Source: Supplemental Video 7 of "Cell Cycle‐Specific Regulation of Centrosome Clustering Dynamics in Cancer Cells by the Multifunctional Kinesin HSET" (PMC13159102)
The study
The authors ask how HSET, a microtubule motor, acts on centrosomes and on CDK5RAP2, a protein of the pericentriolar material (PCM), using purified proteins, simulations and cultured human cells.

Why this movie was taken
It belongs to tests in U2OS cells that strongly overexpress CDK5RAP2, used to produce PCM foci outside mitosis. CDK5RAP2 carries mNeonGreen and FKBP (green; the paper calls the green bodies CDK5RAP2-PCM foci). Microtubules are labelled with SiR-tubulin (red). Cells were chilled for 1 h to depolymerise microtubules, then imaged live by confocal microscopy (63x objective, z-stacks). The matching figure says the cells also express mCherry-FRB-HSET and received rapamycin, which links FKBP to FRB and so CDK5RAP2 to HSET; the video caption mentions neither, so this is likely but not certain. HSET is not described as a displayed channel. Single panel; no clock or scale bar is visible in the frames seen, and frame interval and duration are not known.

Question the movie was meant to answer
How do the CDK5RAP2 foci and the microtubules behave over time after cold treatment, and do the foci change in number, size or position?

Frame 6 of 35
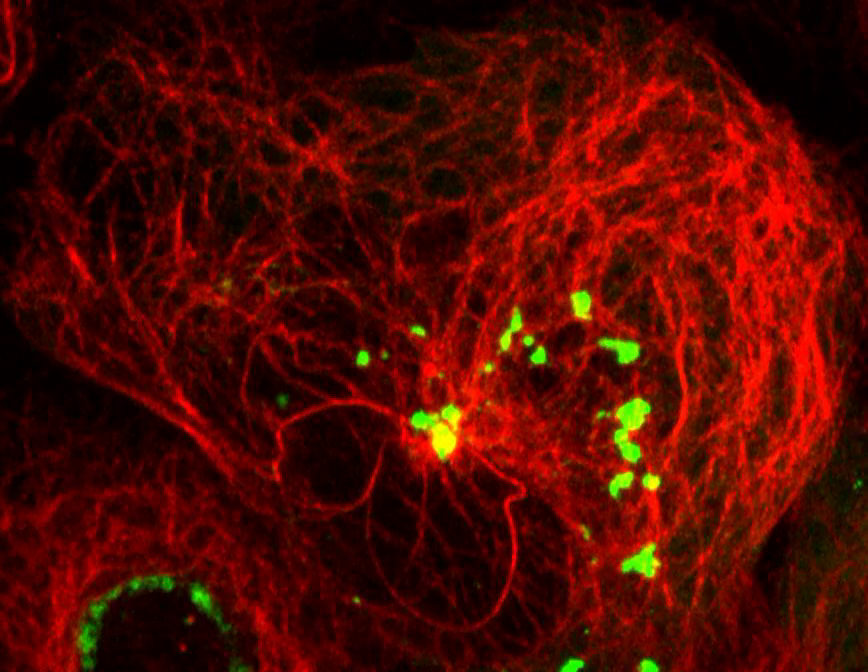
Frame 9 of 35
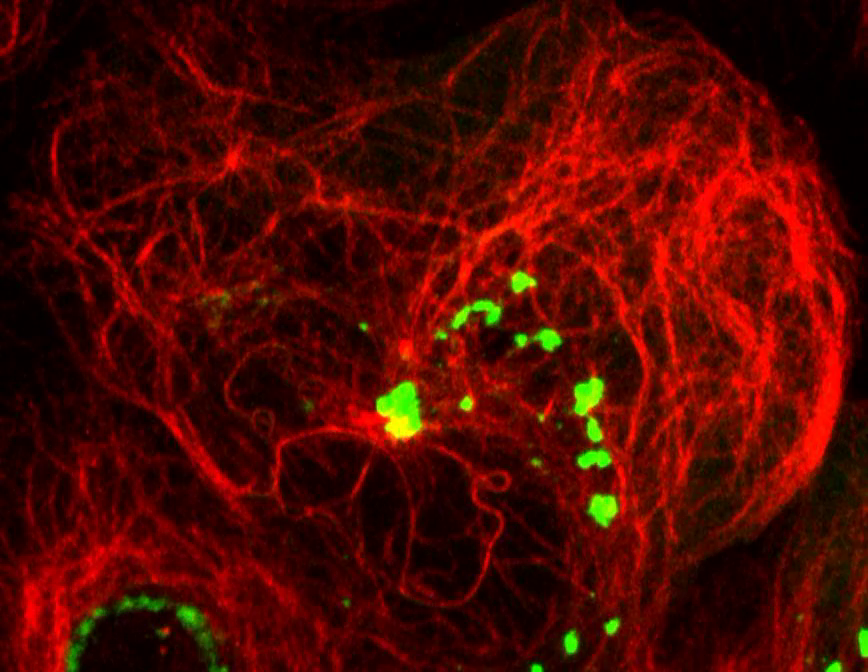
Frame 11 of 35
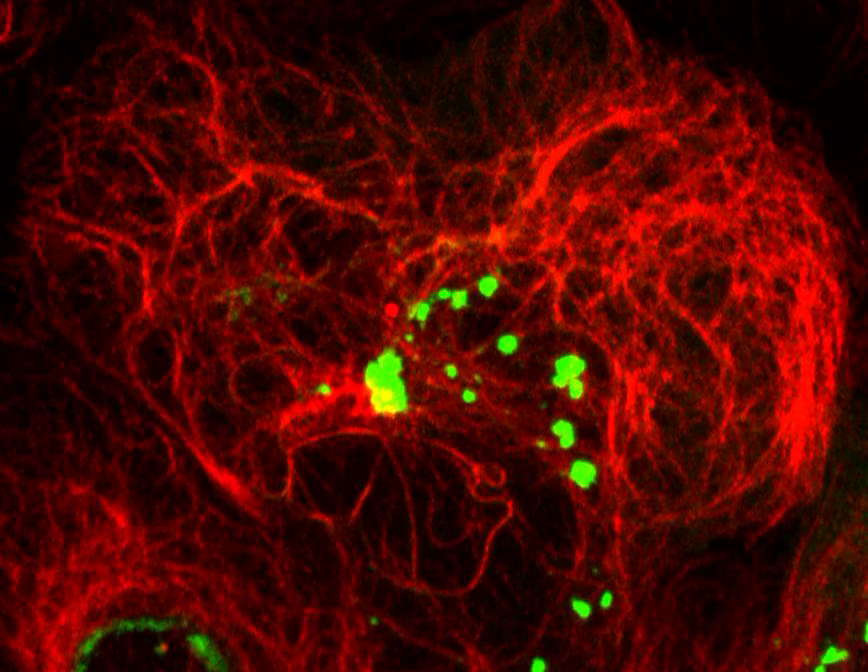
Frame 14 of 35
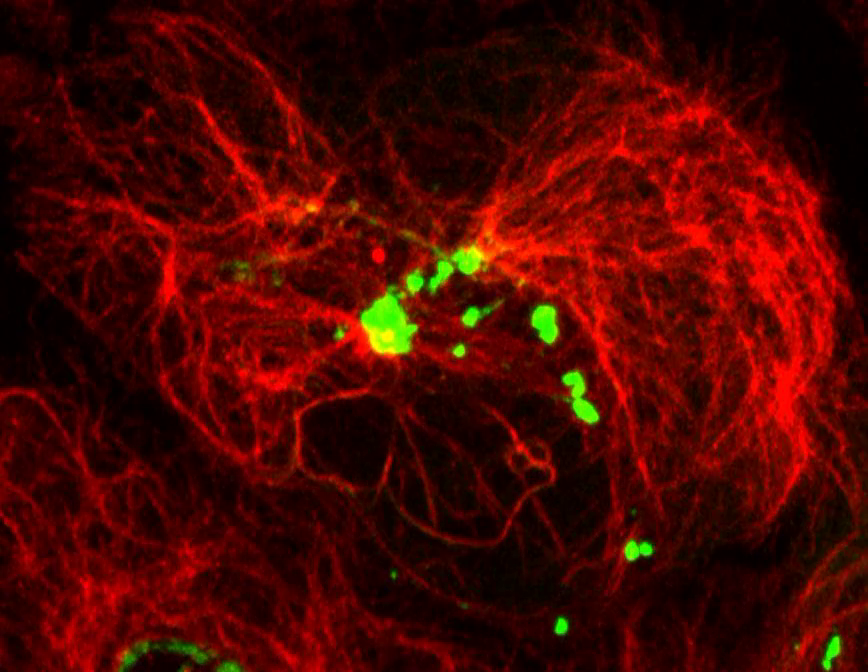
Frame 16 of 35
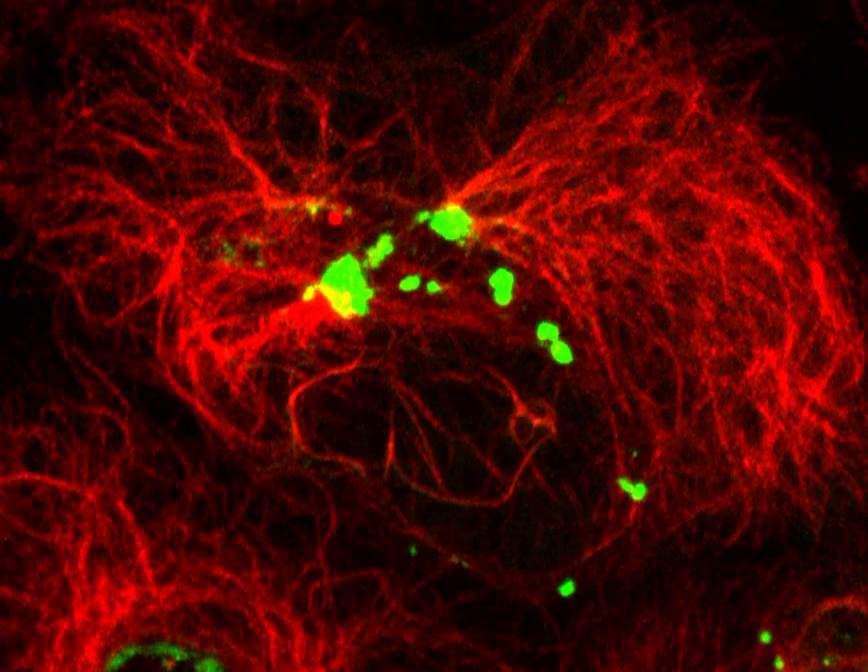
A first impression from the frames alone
CDK5RAP2 selectively coats a long-lived set of looped bundles. CDK5RAP2 builds up along the loops, while brighter peripheral tubulin carries almost none. The loops keep a recognisable branched layout as every other array is rebuilt, and late in the movie they shift together with the oval. This suggests a distinct class of microtubules attached to the nuclear surface or lying inside the nucleus. Bound CDK5RAP2, perhaps with HSET, may crosslink and stabilise them. Filament lining alone is less new, because the paper's tethered comparison cell also shows it. The selectivity and the coupling to the oval are unexplained, and stabilisation by the taxane-based probe could contribute.

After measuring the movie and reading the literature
Long-lived microtubule loops inside or on the nucleus
In one filmed human cell overproducing a centrosome protein, a set of looped microtubules that lies inside or on the nucleus persists through the movie and becomes coated with that protein as the protein builds up over the nucleus, while most ordinary microtubules lose it.

This is one cell in one movie, and the deciding tests (z-planes with a nuclear marker, the HSET channel, a second cell) cannot be run from the files. With that limit, the observation holds.

Two kinds of microtubules are seen. The cytoplasmic array is rebuilt between frames. A second set, smooth arcs that later kink into a ring, a fork and a left-hand loop, sits over the nucleus and can be followed by eye through the movie. Fig. 5O shows this cell to 200 minutes, so the movie lasts roughly three hours (frames matched by eye).

CDK5RAP2 lines this set. At matched tubulin contrast, green on nuclear filaments climbs from 0.9 to 7.5 grey levels and exceeds the cytoplasm in 12 of 12 sampled frames from frame 15. Before that the two are similar, and the brightest cytoplasmic filaments carried as much green until frame 16, losing it by frame 24. The first reader's selectivity from frame 6 is therefore too early.

The timing suggests why. Diffuse CDK5RAP2 falls in the cytoplasm (12.2 to 1.2) and rises in the nucleus (1.2 to 6.8), and lining follows, although any two trends correlate. Loops match the nuclear outline's shift in 14 of 15 steps, without a control for whole-cell motion. They keep their pattern better than cytoplasm over one and three frames from frame 17, but not from frame 14 at lag three, and not reliably at lag six. Recurring filaments over the nucleus are greener than transient ones in 6 of 6 frames, narrowly at frame 18.

The simplest reading is that the loops are inside the nucleus and are coated when CDK5RAP2 arrives. HSET carries a nuclear localisation signal and could bring it, but this is untested, and the paper reports HSET becoming more cytoplasmic with rapamycin. S10, tethered without cold, shows no clear nuclear gain, and the one fixed matching cell shows haze but no clear green loops. Attachment to the outer nuclear surface remains possible. Because loops precede coating, stabilisation by CDK5RAP2 or HSET is not shown; taxane-based SiR-tubulin may contribute.

No repeat is available: 0 of 4 opened movies has tubulin or cold treatment. The paper prints the loops in Fig. 5O without discussing them; supplementary figure images were not seen. The nearest paper opened shows nuclear microtubules decorated by overexpressed plant TPX2; cold brings tubulin into plant nuclei. What is left as new is a CDK5RAP2-coated case in one human cell, not found in seven searches.

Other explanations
(1) Microtubules on, or anchored to, the outer nuclear envelope or in its folds: about 27%. For: same co-movement; no z-data; a neighbouring cell has a green nuclear rim. Against: does not by itself explain why coating follows nucleoplasmic green. (2) Stable cytoplasmic microtubules merely overlying the nucleus, favoured by the 400 nM SiR-tubulin probe or cold-stable: about 10%. For: present at f1; whole-cell motion was not subtracted. Against: confined to the oval; probe reaches all microtubules. (3) Bleed-through, codec or tubulin-proportional artefact: about 3%; bright early loops are not green and bright late cytoplasmic ridges are not green. (4) CDK5RAP2/HSET crosslinking as the cause of persistence: compatible with (best) or (1), not shown, since loops precede the coating.

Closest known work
Nearest, opened (passages): PMC3808333: overexpressed AtTPX2-GFP, an importin cargo, gives drug-resistant decorated microtubule bundles in and around interphase nuclei of Arabidopsis. Same kind of phenotype, with z-sections proving nuclear position; differs in protein, kingdom and lack of cold. Left as new: the CDK5RAP2 coat, a human cell, and timing against nuclear entry, in 1 cell. Opened (passages): PMC6451007: CRM1 exports tubulin; plant tubulin enters nuclei in the cold and leaves on rewarming; soluble tubulin in human nucleoplasm cited to Akoumianaki 2009 (not opened). Not opened, abstracts only: PMC6534603 and PMC6037785 (KIFC1 nuclear transport, HSET with soluble tubulin), PMC4613824 (CDK5RAP2 at plus ends), PMC12863304 (paclitaxel and interphase nuclei).

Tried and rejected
Bleed-through or display scaling: rejected. Lining proportional to tubulin: rejected after f15, not before. Lag-6 rigid tracking: failed in part. S10 boxes unreliable at frames 40-60 because the cell drifts; S8-S10 replay after about frame 93, so frame-95 values were ignored. That CDK5RAP2 creates the loops: dropped, they precede the coat. Loop crumpling from broad arcs to a ring (f1-12): seen, not quantified. Spliced frames: none obvious by eye, no formal test.

